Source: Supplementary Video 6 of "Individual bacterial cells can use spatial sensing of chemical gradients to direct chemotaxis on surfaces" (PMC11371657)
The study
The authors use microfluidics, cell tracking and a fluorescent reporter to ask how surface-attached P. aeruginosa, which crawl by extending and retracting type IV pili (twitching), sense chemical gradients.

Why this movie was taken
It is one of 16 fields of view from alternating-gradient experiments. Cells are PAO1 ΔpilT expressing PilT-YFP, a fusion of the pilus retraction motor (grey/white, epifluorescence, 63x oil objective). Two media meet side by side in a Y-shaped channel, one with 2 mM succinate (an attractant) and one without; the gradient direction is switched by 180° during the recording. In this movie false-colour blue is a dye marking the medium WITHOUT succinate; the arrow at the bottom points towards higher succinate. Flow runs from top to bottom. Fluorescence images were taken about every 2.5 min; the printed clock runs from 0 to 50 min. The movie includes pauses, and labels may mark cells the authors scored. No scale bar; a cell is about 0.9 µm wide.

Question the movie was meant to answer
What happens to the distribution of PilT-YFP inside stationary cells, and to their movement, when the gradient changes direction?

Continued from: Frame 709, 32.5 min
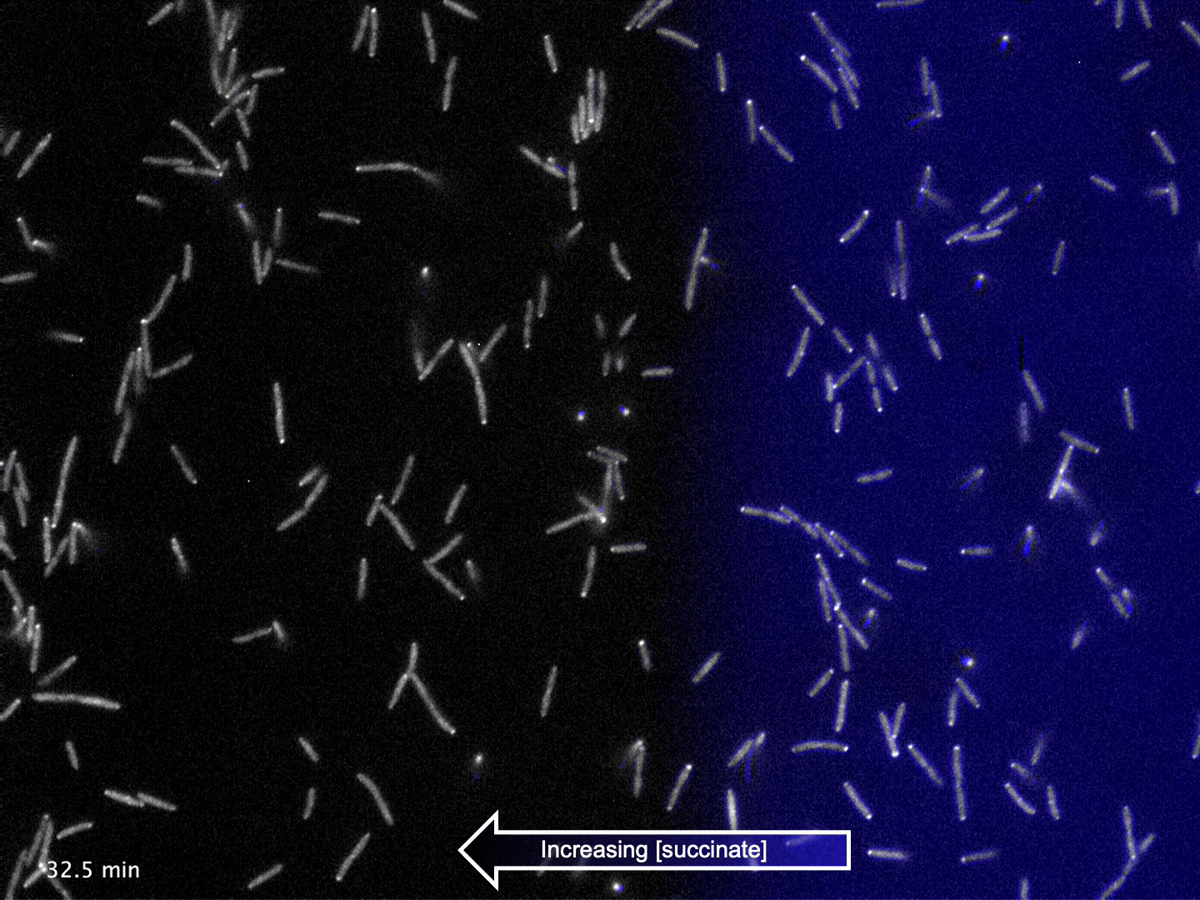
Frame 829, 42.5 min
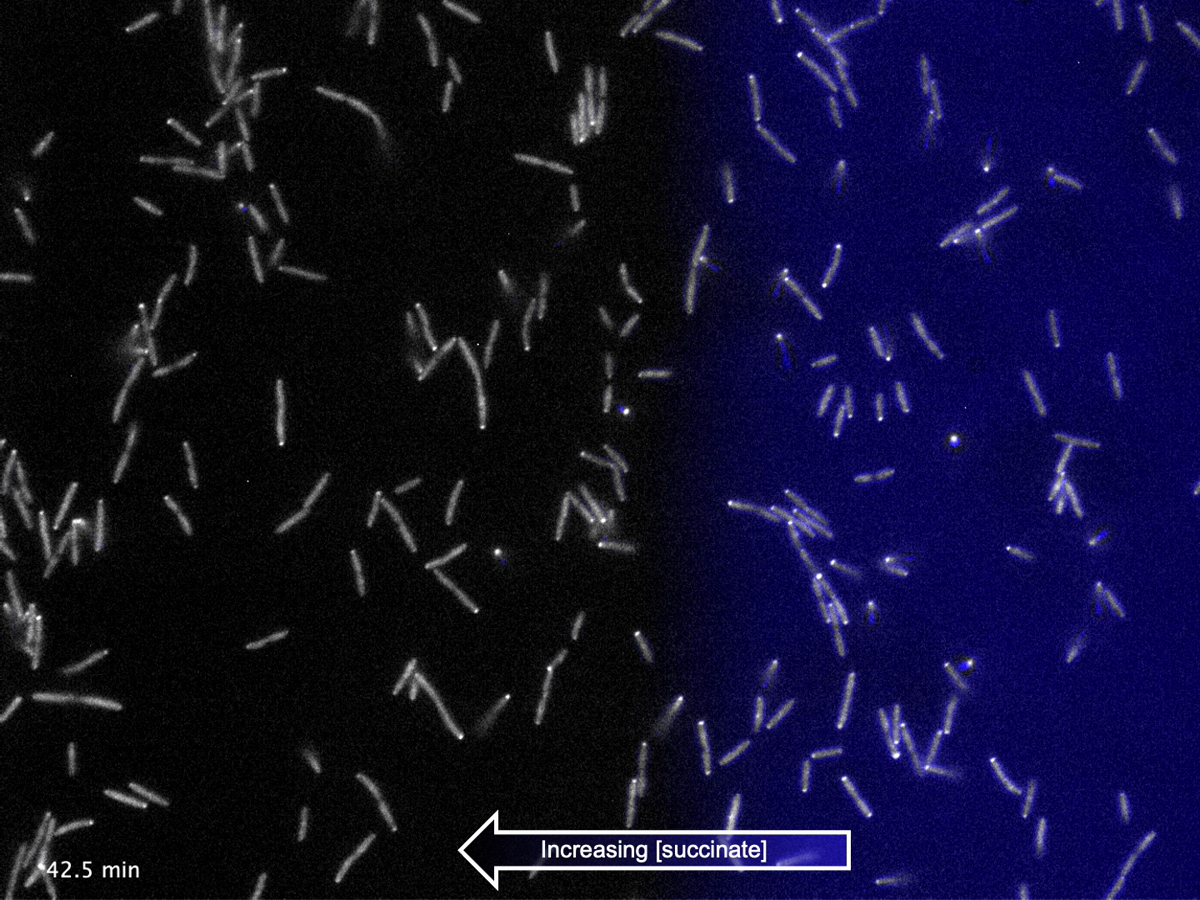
PilT is still changing ends 17.5 min into the new gradient. Deep in the succinate-rich stream, a stationary long rod was brighter at its down-gradient pole through 32.5 min and is brighter at its up-gradient pole by 42.5 min. This second reversal is slower and weaker than the first. The cell is also elongating and lies almost 70 µm from the boundary, where the gradient must be weak, so its cause is less certain. At a similar distance, a nonpolar rod has instead gained a spot at the pole facing away from succinate, and the other rod scored incorrect has crawled on away from it, leading pole brighter.

In the succinate-free stream, a rod that began bipolar now has its dominant spot at the pole facing upstream and toward succinate, and has climbed about 4 µm that way until it touched others. Overlap with their spots makes its polarity harder to judge. Another initially bipolar rod has started to follow the same heading, upper pole bright.

The front rod of the advancing pair has slowed to about a quarter of a cell length, and rods have bunched behind it, so contact and adhesion probably limit the group too. Near the boundary, one rod swung its bright pole toward succinate before moving upstream, turning without relocating PilT, while a neighbour climbed away from succinate. Bright poles still predict heading better than succinate does.

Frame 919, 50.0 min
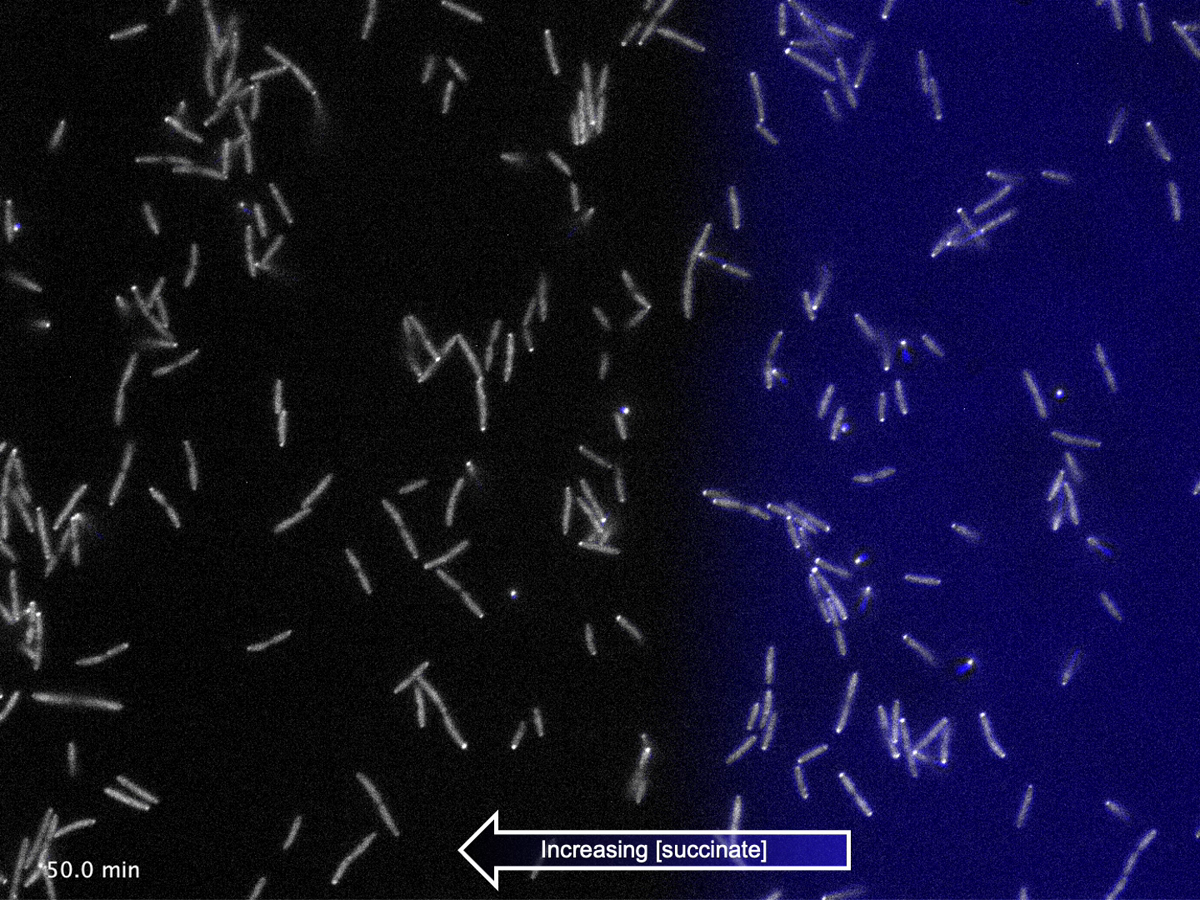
Twenty-five minutes into the new gradient, cells that gathered PilT at one pole are moving with it. In the succinate-free stream, the initially bipolar rod that had just begun to climb goes another 3.5 µm toward succinate and upstream by 47.5 min, bright pole first. A second, which had kept only its up-gradient spot, creeps slowly the same way. The long rod in the succinate-rich stream that reversed its brighter pole now splits at mid-cell, so division will soon reset its poles.

At the stream edge, the old front rod gains only about a third of a cell length. A tilted rod first appears beside it at 47.5 min, probably newly landed, and by 50 min has advanced about a cell length toward succinate, PilT-bright pole leading, to edge ahead. Fresh arrivals therefore move up the gradient too.

Deep in the succinate-rich stream, a long bent rod went about 6 µm upstream and toward the richer side without a conspicuously bright leading pole, so neither a steep gradient nor an obvious PilT spot is needed. Across rods lying along the gradient, those clearly brighter at the up-gradient pole now outnumber the opposite kind by more than three to one; the bias has held since soon after the switch. Because cells arrive, divide and leave, that bias combines relocation in individuals with turnover.

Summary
*P. aeruginosa* twitches by extending type IV pili from its poles and retracting them, so the pole that pulls sets the heading. PilT-YFP marks where the retraction motor gathers, but not when it pulls. From 0 to 20 min, under the first gradient, many rods already had one brighter pole, often recurring at the same end between images. Most barely moved; the movers usually led with that pole, in steps of about 3 µm or less that several seconds of pulling could explain. One rod crawled upstream against flow (2.5–12.5 min), and another across flow toward succinate (12.5–20 min). At 22.5 min the dye-marked medium was absent; by 25 min the gradient was reversed. From 27.5 min, PilT shifted toward the new up-gradient pole in several marked cells, and some then crept that way, while others moved away or along the flow. Growth, division, attachment and detachment continued throughout, so the population at 50 min is only partly the one present at the start.

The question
After the gradient reverses, PilT relocates within stationary cells, mostly toward the new succinate side. The clearest case is a short rod near the boundary whose bright spot changed ends between 25 and 27.5 min while it stayed put; it then crept 1.3 µm toward succinate. A second, slower reversal, in a long rod, was complete by 42.5 min. Most other marked cells began nonpolar or bipolar and gained, or kept, the up-gradient spot. The authors score 11 of 13 such events correct and two incorrect. Both incorrect cells lay more than 65 µm from the boundary, where two others were correct; all nine nearer cells were correct, too few to test a distance effect. Among rods lying along the gradient, the average brighter pole also moved from the old succinate side (0–20 min) to the new one (27.5–50 min), while rods along the flow showed no such change.

Movement follows less tightly. Several repolarised cells crawled bright pole first toward succinate, but rods creeping at the stream edge already pointed that way, and one incorrect cell moved away. A cell that relocates PilT before moving cannot owe the change to its own travel, which fits sensing along the cell body, as a review concludes for twitching *P. aeruginosa* (PMC12632253). This movie alone cannot exclude a response to the change over time, since both streams changed at the switch. Spontaneous changes also occur, so rates must be compared across many cells and fields, including a uniform switch as a control.

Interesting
1. One long rod in the initially succinate-free stream stayed in place for 50 min and lengthened by only about a tenth, with mostly diffuse PilT. A nearby long rod had divided into two by 30 min. The first may have impaired division or few working pili; its immobility is clear, its cause a guess. Pilus labelling with membrane and DNA stains would test this.

2. Some cells appear tilted or end-on, often with a bright PilT spot at the focused pole. That pole may be anchored by pili, making tilting part of attachment and detachment. I am moderately sure of the tilt, less of the anchoring. Z-stacks and pilus-deficient mutants would help.

3. Divided cells often remain as V-shaped pairs or end-to-end chains, sometimes with PilT near the contact. Adhesion there, or inherited polarity, might limit crawling. The pairs are clear, but their effect on motion is uncertain. Lineage tracking with old-pole labelling could compare paired and single cells.

